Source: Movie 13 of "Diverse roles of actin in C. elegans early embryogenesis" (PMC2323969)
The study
The authors use RNAi and live imaging in early Caenorhabditis elegans embryos to ask what the actin cytoskeleton does, how filamentous actin (F-actin) at the cortex behaves over time, and how polarity proteins and actin regulators influence it.

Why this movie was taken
It is one of a set of RNAi movies to be compared with an untreated embryo of the same strain. The embryo expresses GFP::MOE (green), GFP fused to the F-actin-binding domain of Drosophila Moesin, which decorates actin filaments. The mother was treated with dsRNA against arx-1, which encodes a subunit of the Arp2/3 complex, a nucleator of branched actin filaments; such embryos were imaged 30-36 h after treatment. Single panel, spinning-disk confocal, 63x objective. According to the methods, each time point is a maximum projection of a 7-step Z-stack (1 µm steps) at the cortex, taken every 10 s. No clock, scale bar or axis label is visible in the supplied frames, and which end is anterior is not marked.

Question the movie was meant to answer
How is F-actin organised and distributed at the cortex of the early embryo over time when ARX-1 is depleted?

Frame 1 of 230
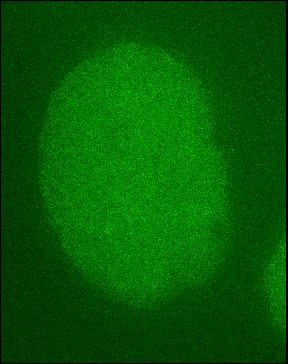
The embryo is a single large C. elegans cell, or close to that stage, whose plasma membrane is lined by a thin actomyosin cortex. In untreated zygotes, after meiosis, this cortex is a contractile meshwork of filaments and foci. A cue from the sperm-derived centrosome locally relaxes it, so actin and myosin flow toward the future anterior, carrying the anterior PAR proteins with them, and the same actin later builds the cytokinetic ring. Formin supplies long unbranched filaments, while Arp2/3 nucleates branched ones. Depleting ARX-1 therefore asks which parts of this cortex need branching, and whether the rest can still contract, polarise and divide.

At the moment the cortex shows no resolved F-actin structure. GFP::MOE is spread almost evenly from pole to pole, with no clear foci, fibres, cap or furrow, so neither end can be called anterior. The probe is probably largely unbound in the cytoplasm or on a fine, sparse mesh, as might be expected before the contractile network assembles. The signal is grainy enough to hide thin filaments, so this frame alone cannot show that Arp2/3 loss has removed them. The shallow dip on one flank could be mild cortical contraction or simply the embryo's shape; later frames should decide.

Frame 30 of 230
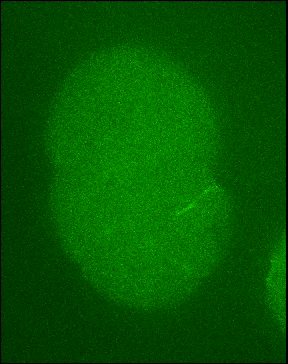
The cortex is contracting, folding the surface of what still looks like one cell, and nearly all the folding lies in the lower half. By about 60-100 s one GFP::MOE-lined fold runs up from near the lower pole and another cuts in from one flank. The flank fold has flattened by about 220 s, while the polar one keeps reappearing at almost the same place. From about 200 s the opposite flank notches and draws in a brighter oblique fold, which reaches about a quarter of the way across by the end. This supports reading the earlier flank dip as contraction, and weakens my suggestion that the contractile network had not yet assembled.

Untreated zygotes also ruffle, then smooth at the posterior as contractility withdraws toward the anterior and a pseudocleavage furrow forms. The smooth upper half therefore hints that the lower end is anterior, though folding is only indirect evidence of polarity. The longest fold may be that furrow or a large ruffle. Actomyosin here evidently still generates force despite ARX-1 depletion, presumably using unbranched filaments, though residual Arp2/3 is possible. Only the folds are bright, perhaps partly because two cortices lie together. An untreated contracting zygote of this strain also carries many bright foci and fibres across its cortex; none are resolved here.

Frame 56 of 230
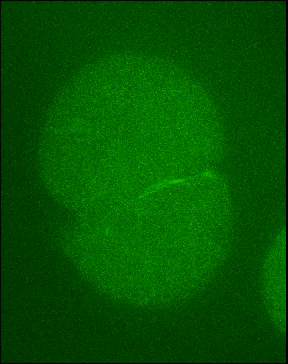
The cortex is now concentrating its contraction at one waist, pinching the embryo into a larger upper lobe and a smaller lower one. By about 90 s the oblique fold has become a branched, Y-shaped GFP::MOE line, as a new transverse arm joins it, suggesting that folds compete within a moving zone of tension. The oblique arm has gone by about 190 s. The transverse line then dominates, brightening and extending from the flank past mid-width, while the opposite flank cuts in as a sharp notch. Contraction from both sides fits a furrow encircling the cell better than my earlier option of an isolated large ruffle.

This may be a deep pseudocleavage furrow or the start of cytokinesis; regression would favour the first, sealing the second. In either case, presumably formin-made filaments and myosin can supply the force after ARX-1 depletion. Outside the furrow neither lobe shows a GFP::MOE meshwork, foci or cap. An untreated embryo of this strain at pseudocleavage crowds bright foci and fibres into its anterior lobe, so the furrow is preserved here without that visible cap. The lower end remains my tentative anterior because the earlier folds were there; polarising flow cannot be followed without trackable foci.

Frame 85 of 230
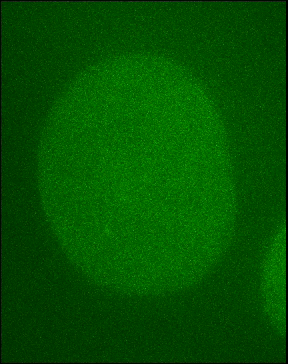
The cortex has released its contraction and the furrow has regressed, so the embryo is one smooth, ovoid cell again. The notch opposite the bright fold is still sharp about 50 s in, then opens to a shallow bend by about 100 s. The GFP::MOE line shortens toward its own flank and breaks into irregular clumps, which are gone by about 190 s. The surface then stays smooth for the last 100 s or so.

Regression favours pseudocleavage over cytokinesis, though only a later furrow that seals can rule out a failed division. In untreated zygotes this furrow also relaxes as the pronuclei meet, before mitosis, probably as cortical myosin activity falls. Here, relaxation evidently does not require normal ARX-1 levels. The clumps could be F-actin left as the fold disassembled or crumpled membrane flattening out.

During regression small GFP::MOE spots come and go, mostly on the lower lobe, weakly supporting that end as anterior. This is where the depleted cortex differs most from the untreated one, whose anterior half stays covered in dense F-actin patches for about 5 min after its furrow relaxes. Branched nucleation is therefore probably needed for most of those patches.

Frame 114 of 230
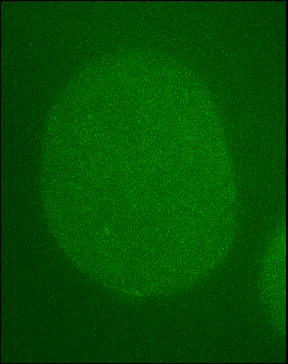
The embryo stays smooth and undivided for about 200 s, but it is advancing through the cell cycle inside. For roughly the first 100 s a faint, rounded region of higher signal occupies the cell centre, then fades. It is about a quarter of the cell's width, so it is probably the joined pronuclei or forming spindle region after centration, and its fading could mark nuclear envelope breakdown; GFP::MOE is not a nuclear marker, so this is a guess.

The cortex then begins to reorganise at the lower pole. A GFP::MOE patch appears there by about 240 s, and by 270-290 s a thin bright line follows that pole's edge while the nearby outline flattens slightly. This is probably renewed actomyosin contraction, with F-actin gathering or the surface folding into a small ruffle.

In untreated zygotes, contractility returns around anaphase after this quiet period. The timing here fits that, though no cleavage furrow has formed. Activity at the lower pole agrees with the earlier folds in marking that end as anterior, but one patch is weak evidence. Apart from it, the cortex again lacks the F-actin patches that an untreated embryo shows in this phase.

A small spot in the lower half has held its position since the start, unlike the brief spots seen as the furrow regressed. If it is cortical F-actin, it argues against strong local flow; its identity is uncertain.

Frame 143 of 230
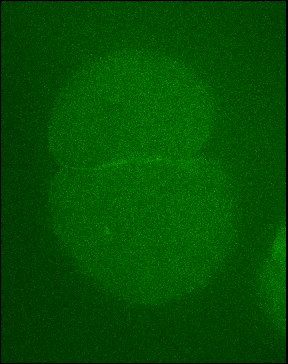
The embryo is now dividing, and this furrow, unlike the earlier one, crosses the cell and persists. Both flanks indent by about 40 s; F-actin gathers at both notches by 50-60 s, as a patch at one and a small rimmed bulge at the other. An F-actin-lined boundary spans the width by about 80 s. Over the next 200 s the line varies in brightness, small bright kinks come and go at its ends, and the two lobes round up and stay separate.

This supports cytokinesis and strengthens the pseudocleavage reading of the first furrow, though complete sealing cannot be seen. The furrow comes about 450 s after the first one relaxed, close to the 400-500 s reported for other zygotes (PMC6679585), so the cycle is not obviously delayed. Normal ARX-1 levels are evidently not needed for a furrow to form and cross the cell; formin-made filaments and myosin presumably drive it.

The lower lobe is larger, with about 60% of the projected area. In untreated embryos the anterior daughter, AB, is the larger, so the lower end is probably anterior, as the earlier folds and the polar line, gone within about 20 s, suggested. Unequal division implies polarity still positioned the spindle. The fixed spot stays put through furrowing, so it may be attached outside the cortex, such as a polar body, making it poor evidence about flow. The rimmed bulge, gone within about 40 s, could be a small bleb.

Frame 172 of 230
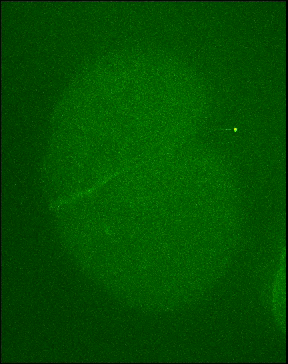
The two daughter cells stay separate, but their shared boundary bends and swings, and small bulges repeatedly form where it meets the surface. At about 20-70 s membrane bulges at one notch with an F-actin line at its base; at 100-130 s a GFP::MOE-rich bulge sits on the lower cell's shoulder at the other; and at about 220 s a tiny bright ring lies there. Each lasts only tens of seconds. This looks like blebbing, in which contractile pressure lifts membrane from the cortex and actin then rebuilds beneath it, and it supports the same reading of the bulge seen during furrowing.

The contact line meanwhile breaks up and slants, returns to nearly transverse by about 190 s, then tilts strongly over the last 100 s, one end dropping toward the lower pole while the opposite notch moves the other way. The tilt grows from about 7° to about 30°. In an untreated embryo of this strain the contact stayed much steadier during the same stage and no such bulges appeared, so depletion may have left cortical tension uneven; single embryos cannot prove it.

The notches argue against furrow regression, although the line is sometimes lost past mid-width and sealing remains unproven. F-actin still appears mainly at the contact, where two cortices overlap, and neither daughter has begun a new furrow. The fixed spot does not follow the swings, further supporting a position off the moving cortex.

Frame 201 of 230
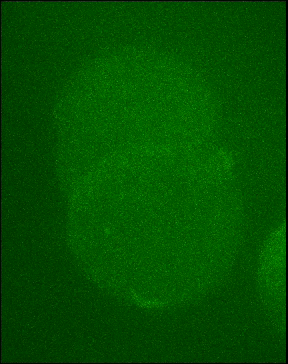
The lower cell rounds against its neighbour, and its cortex then reactivates, probably as it goes through mitosis. The GFP::MOE-lined contact tilts further, to about 40°, spanning from flank to opposite notch by about 50 s, which strengthens the case for complete separation. By 100-150 s it has dimmed into an arc bulging into the upper cell. In untreated two-cell embryos AB bulges into P1 because its cortical tension and pressure are higher (PMC3254656), so the curvature supports the lower cell as AB and suggests that this tension difference survives depletion.

At about 170-190 s F-actin lines the lower cell's shoulder beside the notch. From about 260 s a clumpy, F-actin-rimmed bulge stands out there, making the surface angular: another probable bleb. From about 200 s a line brightens along the lower cell's free pole, then curves and lasts to the end of the interval. A similar polar line preceded the first furrow. Untreated AB usually divides on a spindle set across the long axis, so this pole could be where its furrow starts, but a cortical ruffle is equally possible: no ingression is visible. The first furrow began about 830 s ago, and AB of the untreated embryo furrowed about 870 s after its own, so division is due.

Local cortical F-actin evidently still assembles or gathers after ARX-1 depletion, but the patches that spread over untreated AB at this stage are not seen.

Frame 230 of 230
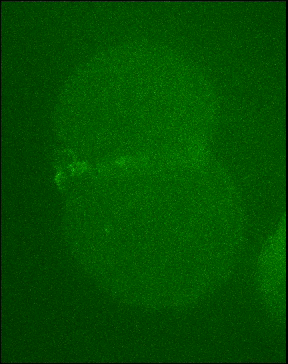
Blebbing beside the contact between the cells continues and intensifies: pressure appears to push membrane out locally, and F-actin then lines the bulge. Bulges now arise at both notches. At about 130-150 s a rounded one with a faint rim stands out from one flank; its rim brightens and the bulge is gone by 190 s, as F-actin brightens at the opposite shoulder. At about 230 s another appears as a faint ring and within 20 s carries a complete, bright F-actin rim. By 290 s it has become bright clumps, with a new faint arc beside it. A faint bulge that gains its rim only afterwards is what blebs do elsewhere: membrane leads, and the cortex rebuilds before retraction (PMC4110400).

Lowering Arp2/3 also reduces cortical tension and provokes blebbing in T cells (PMC7028084). Branched actin probably helps hold membrane to the cortex here too, whereas the rim could be built by formin or residual Arp2/3. Contractile pressure is another likely contributor.

The polar line fades within about 100 s without ingression, so it was a ruffle, a small bleb or a furrow that never advanced. The contact persists as a broad band with a bright GFP::MOE patch, and neither daughter has visibly divided about 1120 s after the first furrow; the untreated AB took about 870 s. Depletion thus spares the first cleavage, leaves the surface unstable and may delay or block AB's division, though one embryo, seen only near its surface, cannot settle that.

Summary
The early embryo's shape is controlled by a contractile actomyosin cortex. At 10 s per frame, GFP::MOE was nearly even at first, then F-actin-lined folds appeared from about 60 s, mostly in the lower half. Contraction concentrated into a deep waist by 550 s, which opened again by about 720 s, so it was most likely a pseudocleavage furrow. The cell stayed smooth while a rounded central region, probably the pronuclei or spindle region, brightened at about 820-950 s and faded. A line marked the lower pole at about 1110-1130 s. A second furrow indented both flanks by about 1170 s and an F-actin-lined boundary spanned the cell by about 1210 s. It persisted, indicating cytokinesis into two unequal cells; the larger, lower one is probably AB, whose contact later bulged into its neighbour. Transient bulges formed at the ends of the contact from about 1190 s and became prominent after about 1960 s. The contact swung to a tilt of about 40° by 1800 s. AB had not visibly divided by 2290 s. Formin-made filaments and myosin probably supplied the force, with branched actin possibly stabilising the surface; neither was tested directly here.

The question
After ARX-1 depletion, resolved cortical F-actin is sparse and transient. It appears in early folds (frame 30), the pseudocleavage furrow (frame 56), the lower pole (frames 114 and 201), the daughters' contact (frame 172) and the bulges beside it (frame 230). The rest of the cortex shows even GFP::MOE. An untreated embryo of the same strain instead fills its anterior cortex with bright foci and fibres during pseudocleavage, keeps dense patches there for about 5 min afterwards, and rebuilds them in AB. Such foci covered about 2-3% of its cortex after pseudocleavage, against less than 0.5% here. ARX-1 is therefore probably needed for most cortical foci and the anterior cap, but not for folding, pseudocleavage or the first cytokinesis. Noise and a signal that dims over time, probably by bleaching, could still hide fine filaments, and apposed membranes exaggerate brightness. Depletion was not measured, and each condition is one embryo.

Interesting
First, bulges recur at the ends of the daughters' contact, and one gains a complete F-actin rim within about 20 s of appearing as a faint ring. Weakened membrane-cortex attachment could favour blebs there, with formin rebuilding their cortex. I am fairly sure they are blebs, but less sure which daughter makes each. Imaging a membrane marker with GFP::MOE, then reducing myosin or formin activity, would test this.

Second, a line appears at the lower pole just before the first furrow and again at about 1910-2070 s, close to when AB should divide, but the second time no furrow follows. AB was still undivided about 1120 s after the first furrow, whereas the untreated AB furrowed after about 870 s. The line could be a polar pulse tied to mitosis or a furrow that failed to advance. Confidence is low. Myosin and chromosome markers across several embryos would help.

Third, the contact swings for minutes after cleavage, while that of the untreated embryo stays much steadier. Unequal or unstable cortical tension is possible. I am confident of the motion but not of its cause. Laser ablation of each cortex and more untreated embryos would test it.

